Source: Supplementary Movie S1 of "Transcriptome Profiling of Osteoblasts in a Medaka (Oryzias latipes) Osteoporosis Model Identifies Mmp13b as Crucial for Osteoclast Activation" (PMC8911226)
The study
The authors use transgenic medaka (Oryzias latipes) larvae in which a heat shock switches on Rankl, a signal that induces extra osteoclasts (bone-resorbing cells), as an osteoporosis model. They compare mmp13b knock-out mutants with wild-type siblings.

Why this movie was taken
It is the wild-type reference (mmp13b+/+) for a matching mutant movie. The larva carries rankl:HS:cfp and ctsk:mCherry and was heat-shocked at 9 days post fertilization (2 h, 39°C). Red is mCherry driven by the cathepsin K promoter, marking osteoclasts; bone itself is not labelled. Single panel, live confocal imaging of an anaesthetised larva in agarose. Imaging began 48 h after heat shock (11 days post fertilization), which is 0:00:00 on the printed clock; the last frame reads 11:44:51. There are 80 frames, on average about 9 min apart. Scale bar 50 µm.

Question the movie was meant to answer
How do the shape, size and movement of osteoclasts behave over time after Rankl induction in wild-type larvae?

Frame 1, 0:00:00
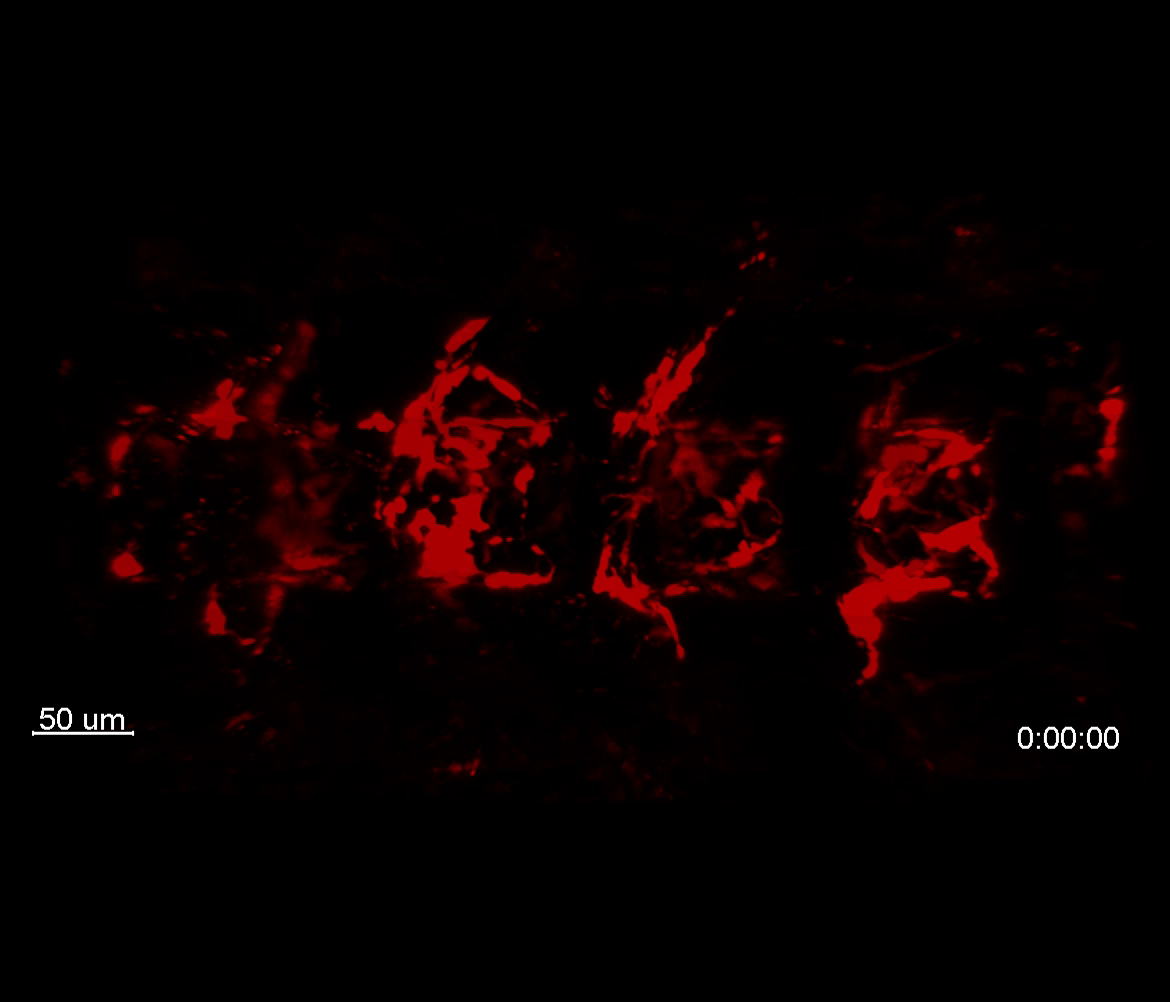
Osteoclasts have colonised the vertebral column of this larva. They arise from macrophage-lineage precursors, which Rankl, acting through its receptor RANK, drives to differentiate and often fuse. Attached to bone, they secrete acid to dissolve mineral and cathepsin K to digest collagen. Few osteoclasts are normally present in medaka this young, so the heat shock two days earlier probably induced most of these. The ctsk reporter marks osteoclast identity, but not active resorption or bone loss. Mmp13b, another matrix-cleaving enzyme, is intact here, so the movie sets the wild-type standard for how osteoclasts change shape, size and position.

The system is already well past induction. Bright cells cluster at intervals of about 115 µm, matching repeated vertebrae, with nearly empty gaps that are probably intervertebral regions. Within each cluster they trace the unlabelled bone: around the vertebral bodies, up slanting struts that are probably neural arches, and down likely haemal arches. Shapes range from small rounded bodies to thin processes and broad, branched masses over 50 µm across, such as the one bending from a vertebral body onto its ventral arch. Such masses could be fused, multinucleated osteoclasts or several touching cells; without nuclei or membranes labelled, a still image cannot decide.

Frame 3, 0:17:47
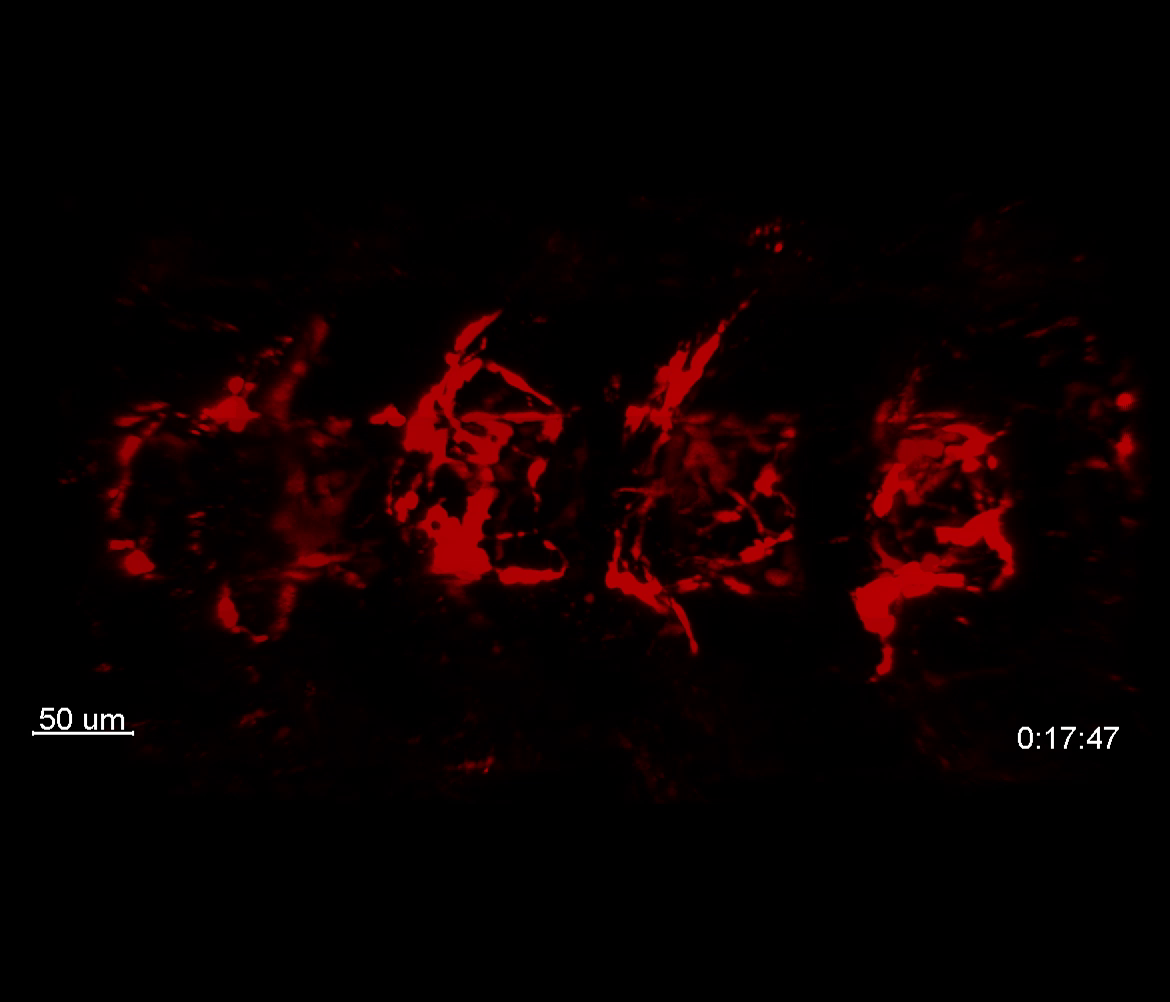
The osteoclasts are mostly holding their positions on the vertebrae while remodelling their edges. The vertebrae and their cells all drift together by about 7 µm, so this is the larva shifting rather than migration. The broad mass that bends onto a ventral arch keeps its outline, as does the large mass two vertebrae away, on the vertebra that carries the most signal. This fits firm, probably integrin-based, attachment to bone.

Smaller cells change faster. Between these two vertebrae, a compact cell spreads within nine minutes along a faint strand that was already there, forming a thin, curved process about 25 µm long that reaches toward a cell below it. This is probably actin-driven extension, or cytoplasm filling an existing protrusion, over the bone surface or toward a neighbour; contact alone does not show fusion. The star-shaped cell at the base of a neural arch becomes more rounded, with a small knob on top. At the field's edge, an elongated cell now appears as two rounded spots, through retraction, separation or a change of depth.

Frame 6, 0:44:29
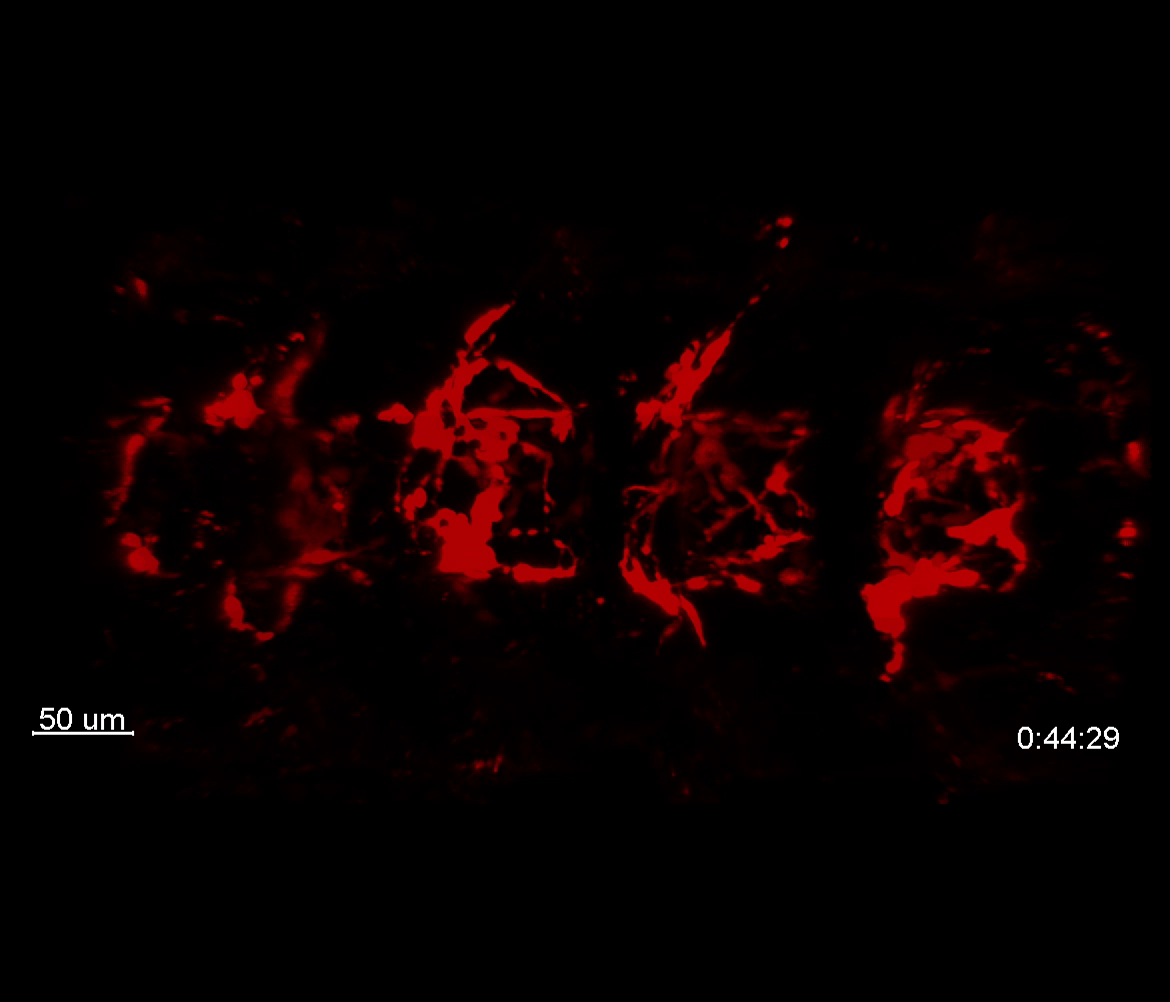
The smaller osteoclasts keep reshaping and repositioning cell material along the vertebrae, while the large masses stay anchored and almost unchanged. On one vertebral body, an oval cell with a thin tail becomes a slender, bent strand in 27 minutes. For the first 18 minutes the cell only rounds up, its bulk moving about 3 µm. Within the next nine minutes most of its signal shifts roughly 10 µm, along a thin strand that already ran toward the broad branched mass above, and leaves the old cell body as a thin line with the tail trailing below. Contraction driving cytoplasm along an existing process would explain so fast a shift. Some mCherry may have passed into the mass, as fusion would allow, but no membrane marker shows whether the cytoplasm joined.

On the next vertebra, a short, compact cell lengthens obliquely until it seems to meet the curved process described earlier, building a more connected network. The star-shaped cell at the neural-arch base has become more lobed, suggesting local edge activity without travel. Another slight shift of the whole column is not migration.

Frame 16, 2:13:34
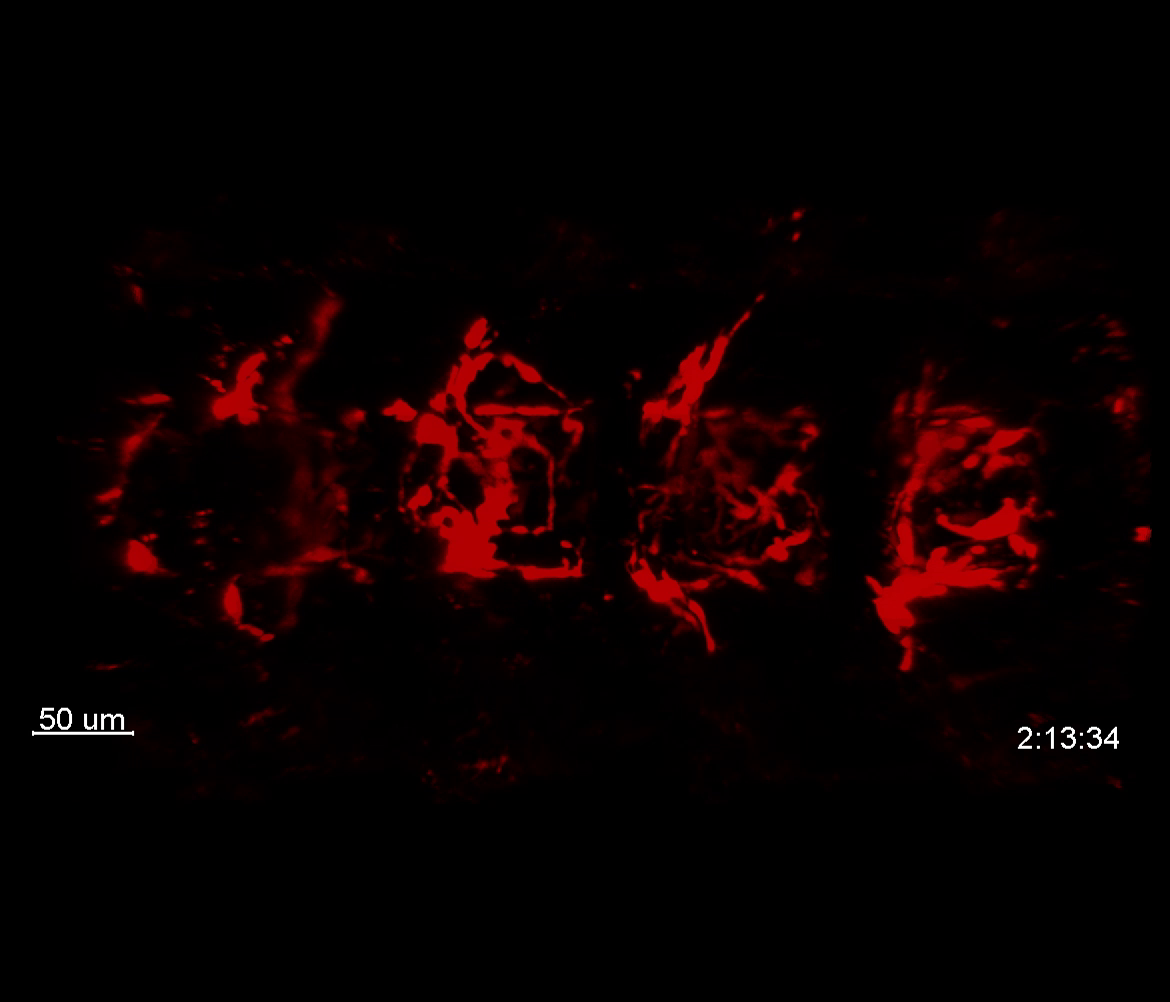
The osteoclasts keep exchanging contacts while the large masses hold their ground, and some contacts prove reversible. Along one edge of the vertebral body with the ventral-arch mass, an oblique cell and a stub above that mass lengthen and meet by 1:29. The lower part then narrows to a spindle, linked upward by thin, beaded strands. Actin-driven extension followed by contraction could explain this; fusion remains unproven. The anchored mass also extends an edge along the bone by roughly 10 µm. Above it, a branched cell pulls in a limb and becomes a crescent with one pointed process, perhaps becoming polarised.

On the neighbouring vertebra, the oblique strand withdraws into a compact star and a gap opens below it, so the network noted earlier was at least partly temporary.

The neural arches differ. On that same vertebra, a beaded thread already runs out along the arch; its tip stays put while thicker cell material fills it outward by over 10 µm. On the next arch, an elongated cell draws in its tip by about 15 µm, and on the arch beyond that a deeper, blurred process lengthens by about 10 µm. Wild-type osteoclasts are thus mostly reshaping and redistributing locally, with no visible travel between vertebrae.

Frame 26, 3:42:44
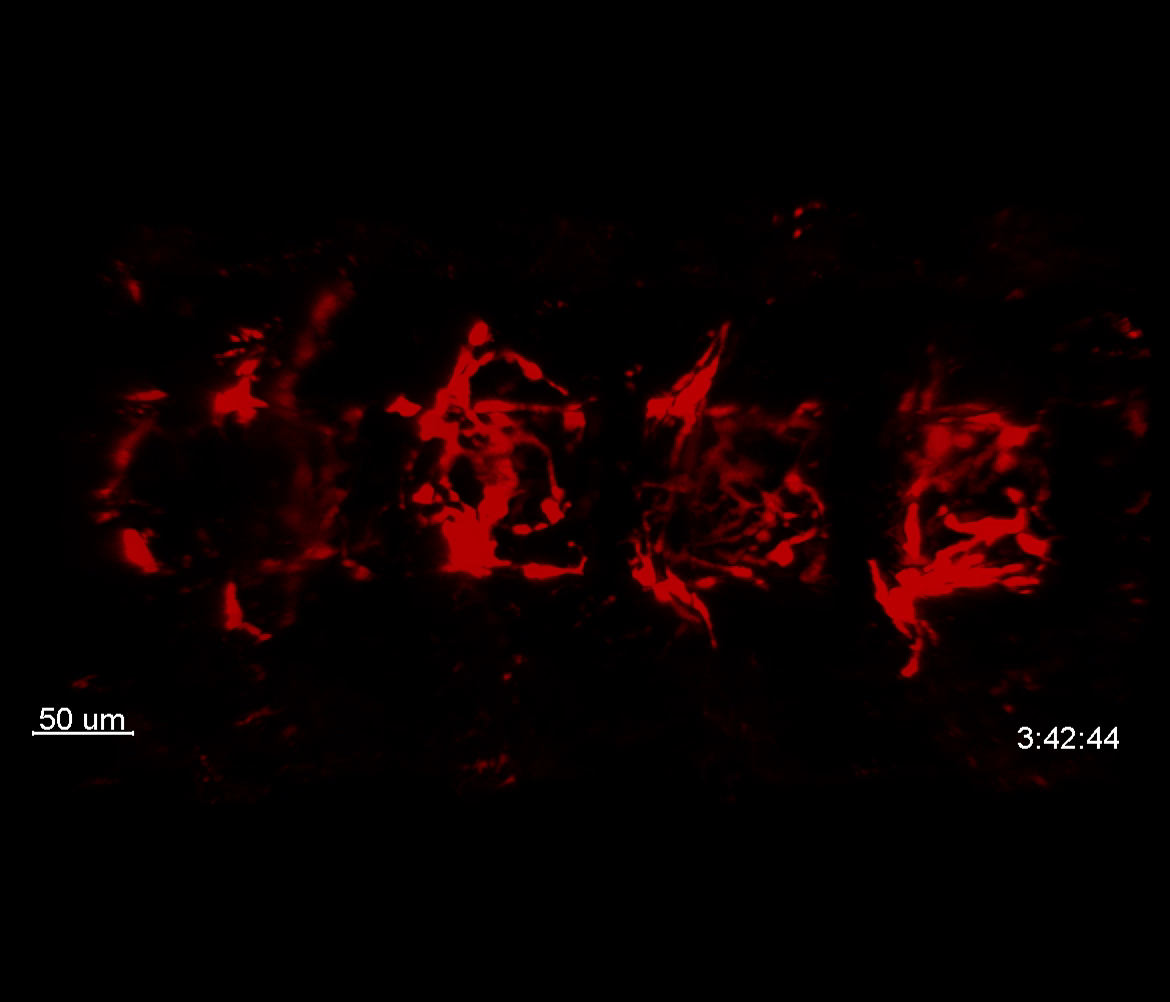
The osteoclasts keep rebuilding their extensions on the bone, and the large masses now join in at their margins. On the most heavily covered vertebral body, the crescent becomes a branched cell, extending a limb toward the ventral-arch mass. This weakens the earlier idea that it was polarising. The mass remains anchored, but it raises a pointed lobe and its ventral tip frays into slender processes by 3:42, probably through local actin-driven protrusion.

Two vertebrae away, a rounded body swells on a thin strand by 3:16, then separates into connected lobes by 3:42. Cytoplasm flowing along the strand or a cell body moving into it would fit; division or fusion cannot be inferred.

Between them, the neural-arch process withdraws by over 10 µm within 18 minutes, then shortens more slowly, reversing its earlier advance. The star-shaped cell on that vertebral body radiates fine arms but stays in place. At the far neural-arch base, another cell's upper limb breaks into small bright spots, through retraction, fragmentation or a change of depth.

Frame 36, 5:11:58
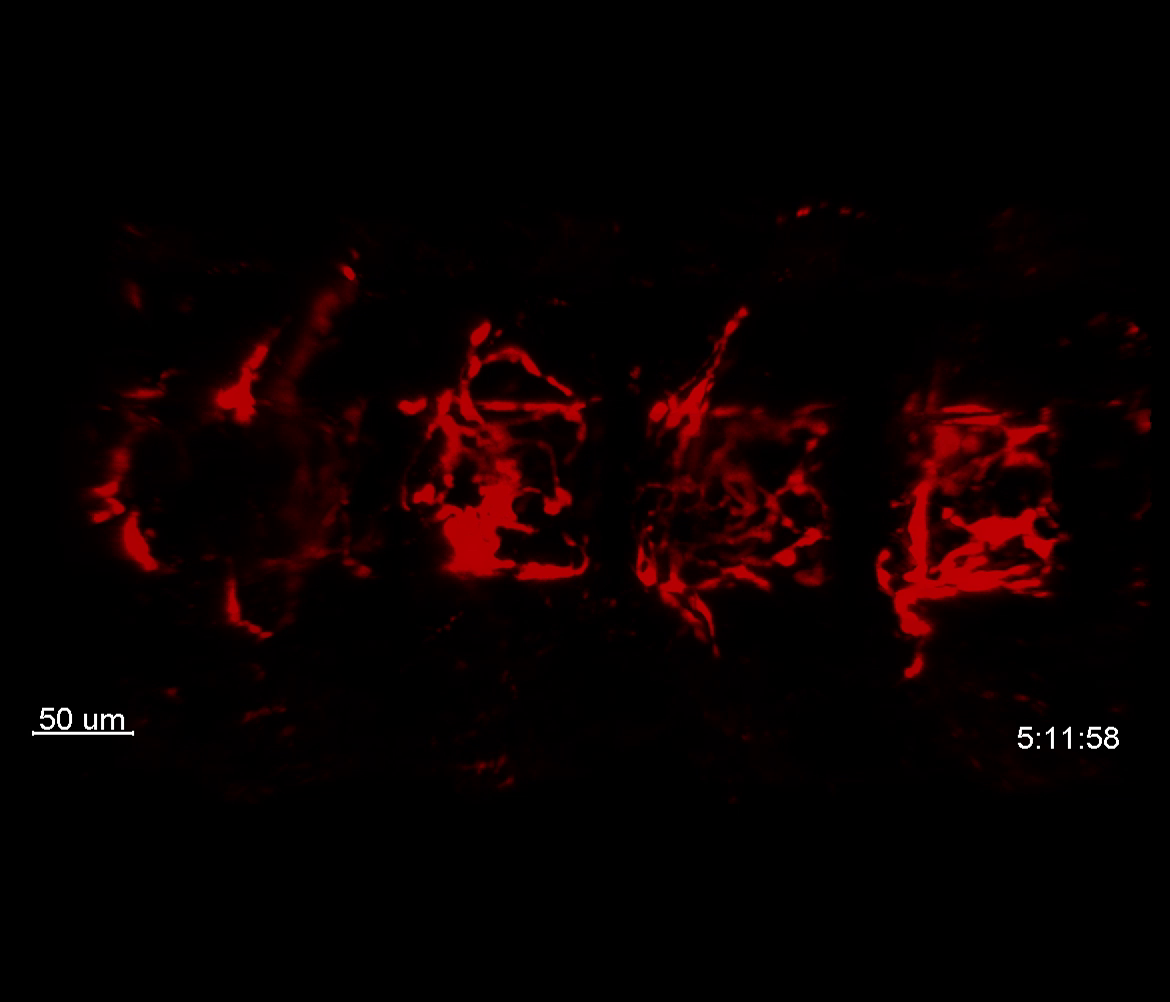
The osteoclasts keep shifting cell material within each vertebra, and several earlier losses reverse. At the far neural-arch base, the spots gather again into one continuous, slanting limb. This makes lasting fragmentation unlikely, though a change of depth could still contribute. The withdrawn neural-arch process re-extends by about 10 µm, mostly by 4:27, while thinning into beaded strands, as if cytoplasm were being spread along narrow, actin-supported extensions.

On the vertebra with the second large mass, the strands near the neural-arch base thin while the mass below broadens and pushes out a blunt process. Cytoplasm could be flowing into the mass, but separate movements of touching cells would look similar. The side strand appears to link with a corner cell at 4:09 and is separate again by 4:18, so this contact lasted minutes.

On the most heavily covered vertebra, the spindle lengthens into a column meeting the anchored mass, and the branched cell thickens. The mass's pointed lobe becomes curved, and its frayed ventral tip consolidates into a knob behind a thin neck.

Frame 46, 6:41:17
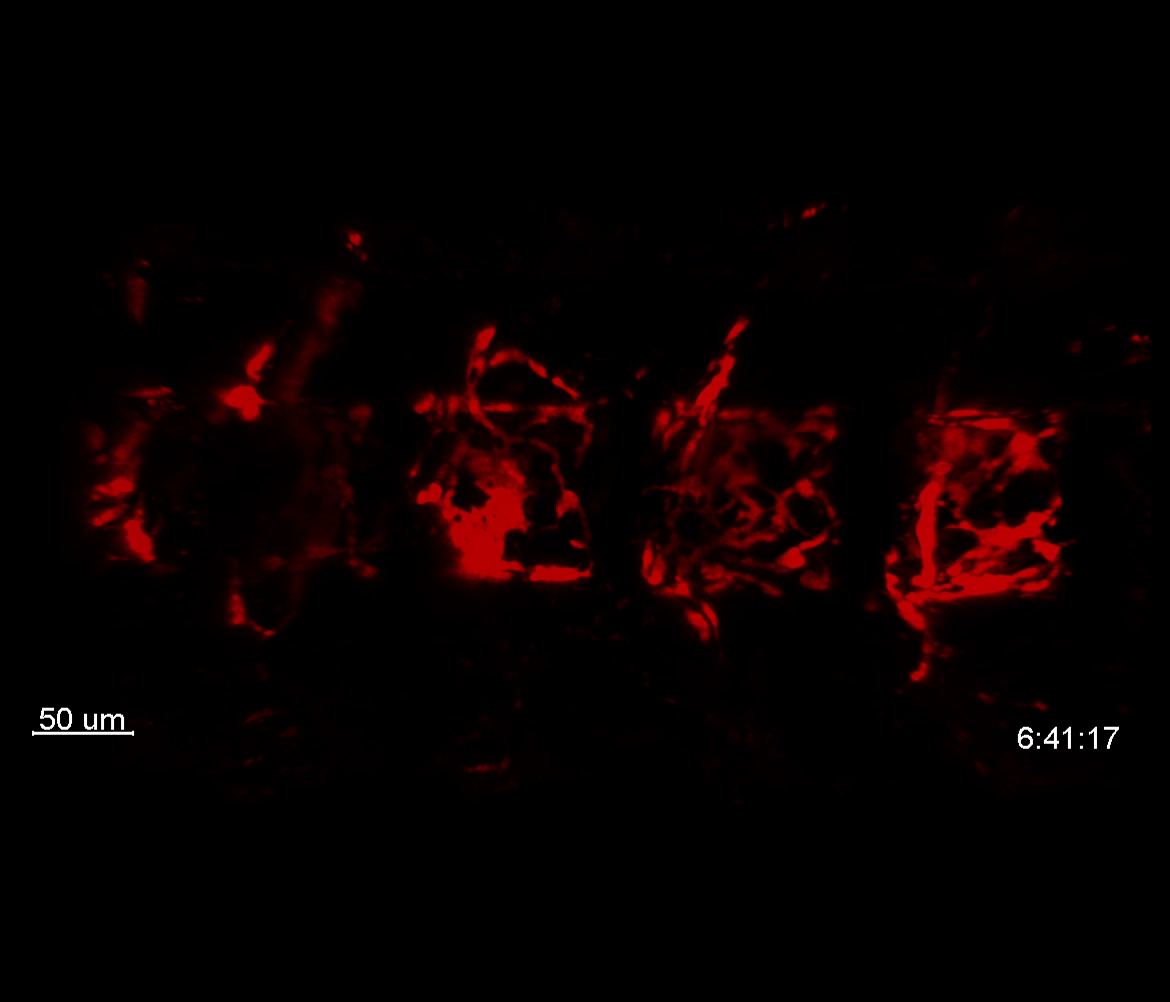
The osteoclasts are now moving bulk material along extensions they made earlier. On the neural arch where a process had thinned into beaded strands, the base empties and a thick spindle forms roughly 15 µm farther out, mostly between 5:38 and 6:23, while the tip pulls back by about 7 µm. Base and tip thus both give material to the middle, as expected if a cell body slides into its own process while contraction draws in the far end. On the same vertebra's ventral arch, paired strands shorten into a compact body, probably by retraction.

On the vertebra with the second large mass, the blunt process withdraws within 18 minutes. The dorsal corner cell then extends along the vertebral edge from about 5:38, and a thin strand reaches the ventral corner by 6:14. Links toward the neural arch thin, but the mass stays anchored.

On the most heavily covered vertebra, the branched cell thins into a more open network as an upper body rounds up. The far neural-arch limb separates from its base again, so its continuity is labile.

